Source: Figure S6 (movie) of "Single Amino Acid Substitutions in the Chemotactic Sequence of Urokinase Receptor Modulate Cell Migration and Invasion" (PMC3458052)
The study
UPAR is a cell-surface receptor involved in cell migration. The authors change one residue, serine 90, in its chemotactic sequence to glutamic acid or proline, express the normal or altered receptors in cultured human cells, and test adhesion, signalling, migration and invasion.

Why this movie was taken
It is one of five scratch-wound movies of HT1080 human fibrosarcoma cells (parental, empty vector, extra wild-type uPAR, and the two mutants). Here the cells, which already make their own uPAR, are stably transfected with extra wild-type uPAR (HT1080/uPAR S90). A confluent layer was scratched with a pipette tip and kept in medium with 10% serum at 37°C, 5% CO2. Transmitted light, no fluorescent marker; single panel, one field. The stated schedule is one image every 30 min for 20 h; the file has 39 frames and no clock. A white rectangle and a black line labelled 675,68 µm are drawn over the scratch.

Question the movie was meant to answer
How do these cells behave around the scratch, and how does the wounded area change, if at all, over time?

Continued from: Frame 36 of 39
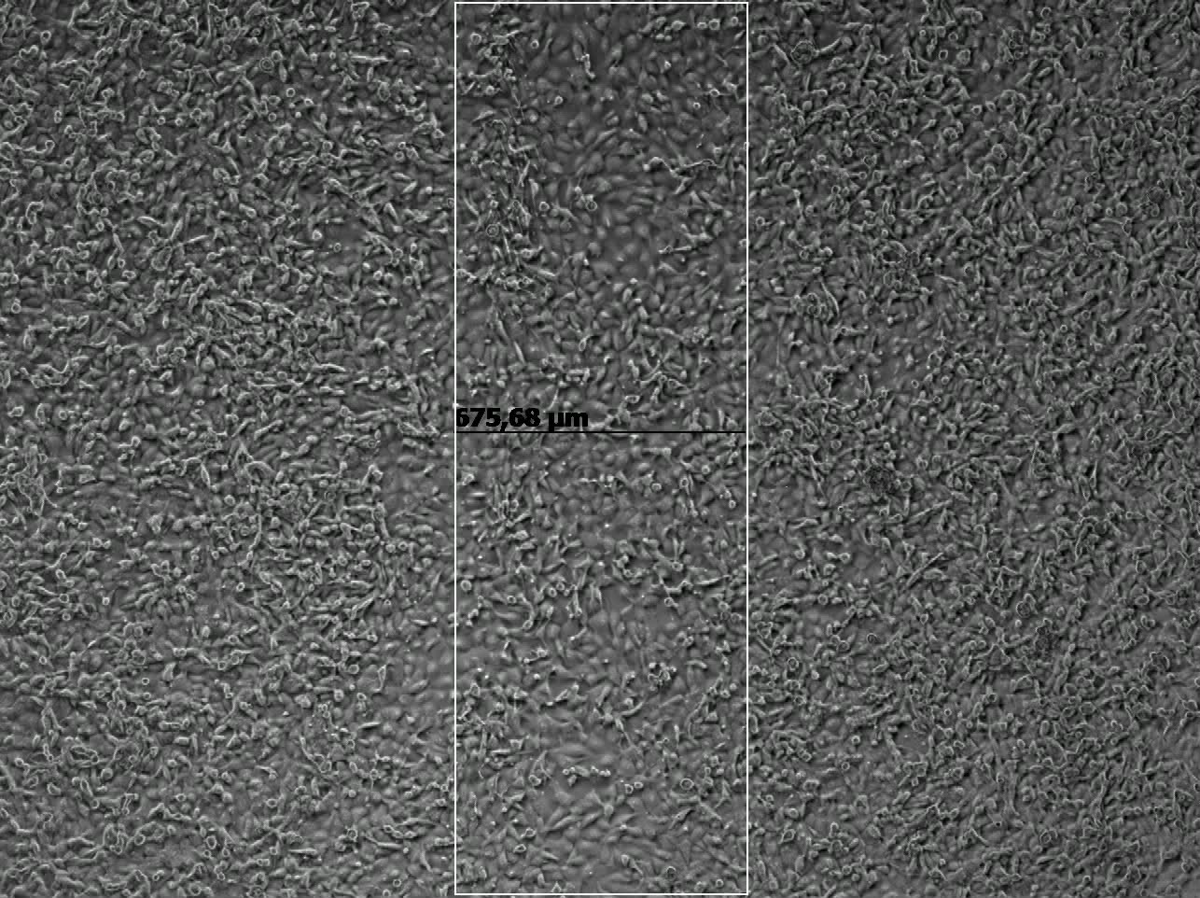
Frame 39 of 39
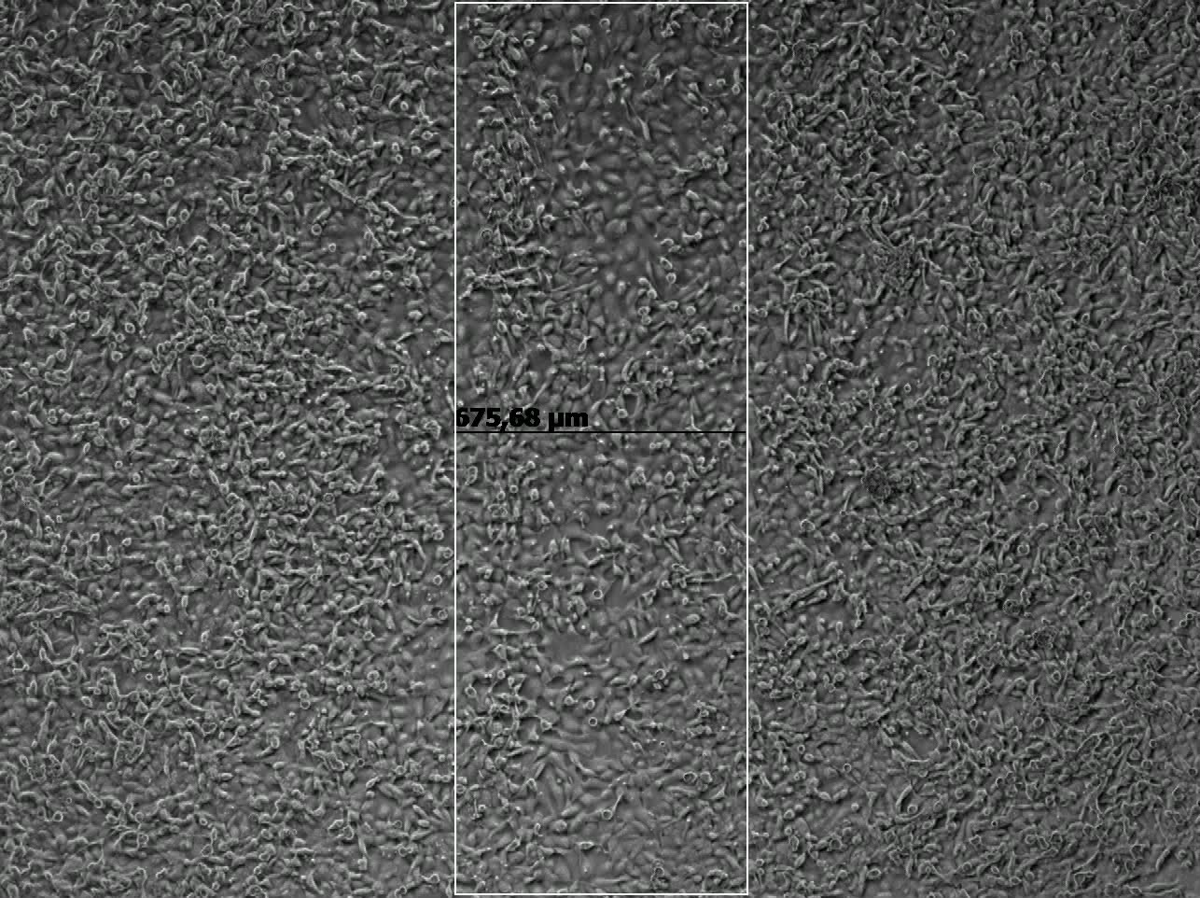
The cells keep the wound closed to the end, about 19 h on the stated schedule, and continue to move without a front to advance. In the left-hand sheet raised cells change position and partners at each step. One flat patch there persists through the interval while another, nearer the old margin, gains raised cells, so this is local reshuffling rather than a new directed flow. Tight groups of raised cells are visible in both sheets, fitting piling up under weak contact restraint, although local division could also build them. The old compact cluster in the right-hand sheet simply stays together, so it says little about this late piling.

The old strip still carries fewer raised cells than the sheets, and the crowding over the residue remains, so coverage is complete before density evens out. Overall, loosely connected individual crawlers, joined by some dividing cells, covered roughly 600 µm in about 16 h, averaging nearly 20 µm/h per edge. This shows that cells with extra wild-type uPAR invade efficiently; attributing that to the receptor or serine 90 requires the parental, vector and mutant movies.

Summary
HT1080 fibrosarcoma cells crawl as loosely connected individuals. Actin-driven protrusion and integrin grip probably power this, with uPAR able to assist through vitronectin, integrins and formyl peptide receptors; none of these molecules is visible here. The scratch gave the crowded cells free space on one side, which biased their movement outward. On the stated schedule, both margins were advancing within the first hour, and the bare strip narrowed from about 600 to 295 µm by 5 h. A clump stranded in the gap proved to be living cells and joined the right front. Advance slowed from roughly 30-40 to just under 20 µm/h per edge as leaders stalled and were replaced, and to about 12 in the last wide pocket. The populations first met at about 9.5 h, bridges split the strip into pockets by 12.5 h, and the last pockets filled at about 16-16.5 h. Cells kept rearranging until 19 h, and the old strip remained sparser in raised cells than the sheets. Crawling explains most of the closure; division contributed too, since a few cells in the strip rounded up and became pairs from about 10 h on.

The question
Cells on both sides invade the scratch and close it completely. The open strip falls from about 600 µm (frame 1) to 295 µm (frame 11) and roughly 110 µm (frame 21), soon after the first bridge forms (frame 20). Only small patches remain in frame 31, and none forms a continuous gap by frames 36-39. The cells move as ragged, loose fronts whose members repeatedly change places, and they join without the gap reopening. The movie answers this question clearly for the one field shown.

The companion movies close too, at different rates. With the same measure, the strip at 10 h averages about 85 µm here, about 170 µm in both parental and empty-vector cells, and about 80 µm in the proline mutant; at 15 h the parental and vector cells still have bare pockets. The glutamic acid mutant is slowest, with open ground left at 19 h, although its low contrast makes its width less certain. That order fits an influence of extra uPAR and of residue 90, and in other work glutamic acid at position 90 blocks formyl peptide receptor activation [PMC5342356]. With one field each and starting widths that differ somewhat, it is suggestive, not proof.

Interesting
Cells look crowded over the residue streaks long after the front has passed (frames 11-39), with more raised-cell contrast than in matched ground along the same margin. Scraped matrix may retain or guide them. I am moderately sure of the crowding, since the streaks themselves add contrast, and unsure of any alignment or of the cause. Staining for vitronectin and fibronectin, tracking cells on and off the streaks, and printing matrix lines would test this.

The fronts slow before they meet, while cells behind them thin out (frames 6-21). Falling crowding could weaken the outward bias, but changing medium or an uneven margin could also contribute. The parental, vector and mutant movies slow as well, so the extra wild-type receptor does not cause it. I am fairly sure of the slowing. Varying seeding density and tracking labelled nuclei would separate speed from directional persistence.

Raised cells become several times more prominent in the sheets away from the wound, while movement continues after closure (compare frames 1, 11 and 39). The same rise occurs in parental and vector cells, so it is a property of HT1080 layers or of the long culture, not of extra uPAR. It could be weak contact restraint, local division or loosened adhesion; focus may exaggerate it. My confidence in the cause is low. Confocal stacks, division markers and an unwounded control would distinguish these.

